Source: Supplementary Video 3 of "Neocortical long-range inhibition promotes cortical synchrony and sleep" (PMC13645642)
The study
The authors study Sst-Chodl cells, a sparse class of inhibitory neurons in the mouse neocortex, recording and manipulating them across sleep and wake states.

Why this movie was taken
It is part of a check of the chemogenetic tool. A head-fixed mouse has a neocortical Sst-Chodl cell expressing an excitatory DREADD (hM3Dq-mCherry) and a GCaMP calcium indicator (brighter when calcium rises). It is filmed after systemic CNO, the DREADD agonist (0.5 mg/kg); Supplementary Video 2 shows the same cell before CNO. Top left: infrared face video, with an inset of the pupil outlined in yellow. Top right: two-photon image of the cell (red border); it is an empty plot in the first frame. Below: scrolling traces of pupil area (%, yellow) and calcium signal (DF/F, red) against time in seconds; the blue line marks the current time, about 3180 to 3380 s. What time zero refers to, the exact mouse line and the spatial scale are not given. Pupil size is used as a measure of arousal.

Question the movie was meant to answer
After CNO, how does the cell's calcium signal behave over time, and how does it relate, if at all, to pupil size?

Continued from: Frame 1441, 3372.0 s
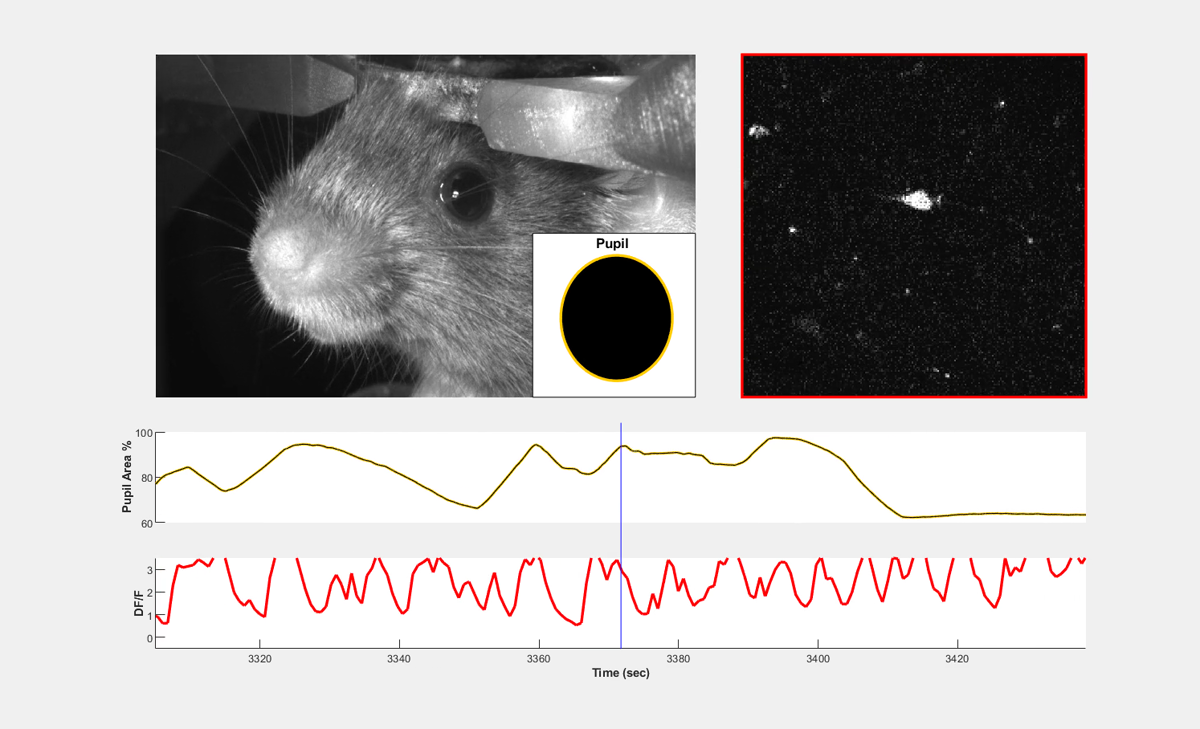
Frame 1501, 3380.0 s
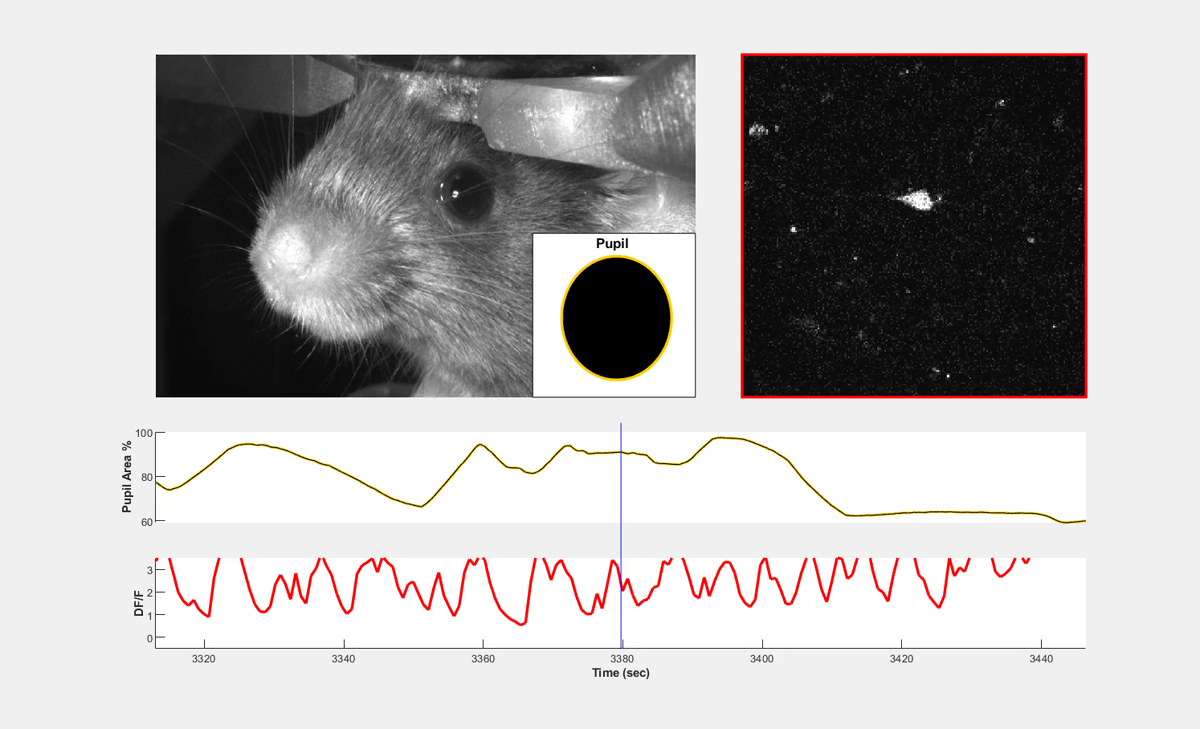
The Sst-Chodl cell completes one more calcium cycle while arousal stays high and almost level, so its rhythm again proceeds without a matching pupil change. The pupil eases only from about 94% to 91%, whereas DF/F falls from about 3 to 1.0, makes a bump to about 1.8 between 3376 and 3377 s, reaches about 3.4 near 3379 s and drops to between 2 and 2.5. The soma fades to a grainy oval and brightens again without matching flares in the small bright spots. The bump was probably brief spiking or store release that clearance overtook before a stronger drive succeeded. The fainter neighbouring cell flares strongly near 3375 s, with the main cell at its trough, so each cell still keeps partly its own time.

The main onset comes about 11 s after the last, matching the low-arousal interval at a pupil near 8%. This weakens any rule linking arousal to wave rate. The snout keeps shifting, so movement-linked input remains unresolved.

Overall, the CNO-exposed cell shows strong, irregular calcium waves across pupil states, without consistent coupling. Before CNO (Supplementary Video 2), the same cell was mostly near baseline at a wide pupil and most active as the pupil constricted, so the contrast fits hM3Dq-driven activity largely overriding arousal control, in one cell and without a vehicle injection for comparison.

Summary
The Sst-Chodl cell expresses hM3Dq, which CNO couples to Gq, phospholipase C and IP3. This should release stored calcium and favour depolarisation, on top of the cell's normal synaptic and neuromodulatory input. GCaMP reports the resulting calcium but cannot separate spiking from store release.

From 3180 to 3213 s, with the pupil at 8–11%, the cell made calcium waves about every 11 s, with rises of about 2 s and slower decay, probably by pumps. The mouse aroused from about 3213 s, its pupil reaching about 66% by 3235 s, with snout and whisker movement from about 3216 s. The waves continued, mostly at 6–10 s intervals. From 3276 to 3300 s they partly overlapped; the cell then held high calcium at about 3308–3315 s. Uneven cycling followed to 3380 s, with deep troughs near 3306 and 3366 s, while the pupil ranged from about 66% to 95%. Small bright spots nearby did not flare with the soma, so the waves were not a field-wide artefact. A fainter neighbour, probably a second cell body, pulsed too: about every 7–8 s at the small pupil, out of step with the main cell, and partly in step after arousal.

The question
After CNO, the cell's calcium oscillates strongly throughout, from DF/F troughs of about 0.2–1.6 to peaks mostly of about 2.7 to above 3.5, without consistent coupling to pupil size. Strong waves occur at a small pupil (3180–3213 s), and waves continue during nearly steady dilation (3249–3274 s). Calcium falls while the pupil widens (3218–3221 s, 3303–3306 s), rises with it (3221–3223 s), and falls with it (3360–3366 s). Once the pupil is wide (after 3230 s), the two are essentially uncorrelated (about 0.02, with peaks clipped by the axis). Waves do become taller, less regular and often more frequent after arousal, so weak modulation remains possible, although a slight tissue shift at arousal may add to their height.

Before CNO (Supplementary Video 2), the same cell behaves differently. It stays near baseline for long stretches at a wide pupil (median DF/F about 0.1, maximum about 2.5) and is most active around constriction, giving a negative correlation of about −0.46. After CNO the median is about 2.1, and even the troughs leave the soma brighter than its earlier resting level. The comparison supports CNO raising activity and largely uncoupling it from the pupil, but it is one cell, recorded at two different times, without vehicle or receptor-free controls, and some peaks are clipped.

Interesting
1. The roughly 11 s rhythm at low arousal could be an intrinsic, IP3-driven store oscillation or network-driven bursting. The neighbouring cell, which barely varies before CNO, then runs at 7–8 s, so one shared pacemaker is unlikely and a separate oscillator in each cell is favoured. After arousal the two become partly correlated (about 0.5, against 0.16 before), hinting at common input. I am confident that both pulse, but not that the neighbour is an Sst-Chodl cell carrying hM3Dq. Imaging several identified cells together, with synaptic blockers and store depletion in slices, would separate the sources.

2. The cell can hold high calcium: about 7 s from 3308 s, and, in the plotted record beyond the movie, at about 2.7 or more from 3427 s to at least 3440 s, often off scale, at a pupil near 60–64%. Troughs also tend to be higher after arousal. This could mean growing receptor drive, sustained spiking or indicator saturation. I am moderately sure of the pattern, not the cause. Longer unclipped recordings across CNO doses, with vehicle controls, would help.

3. Some rises begin within about a second of facial movement (near 3277, 3307, 3321 and 3356 s), perhaps reflecting motor-related input. But others begin with the face still (near 3298, 3341, 3349 and 3352 s), and calcium falls through about five seconds of movement from 3361 s. Across 16 movement onsets, the mean calcium change over the next 2 s is no larger than shifted times often give (chance about 0.2), so a link is not established. More movement onsets, with a calcium-insensitive fluorophore as control, would test it.

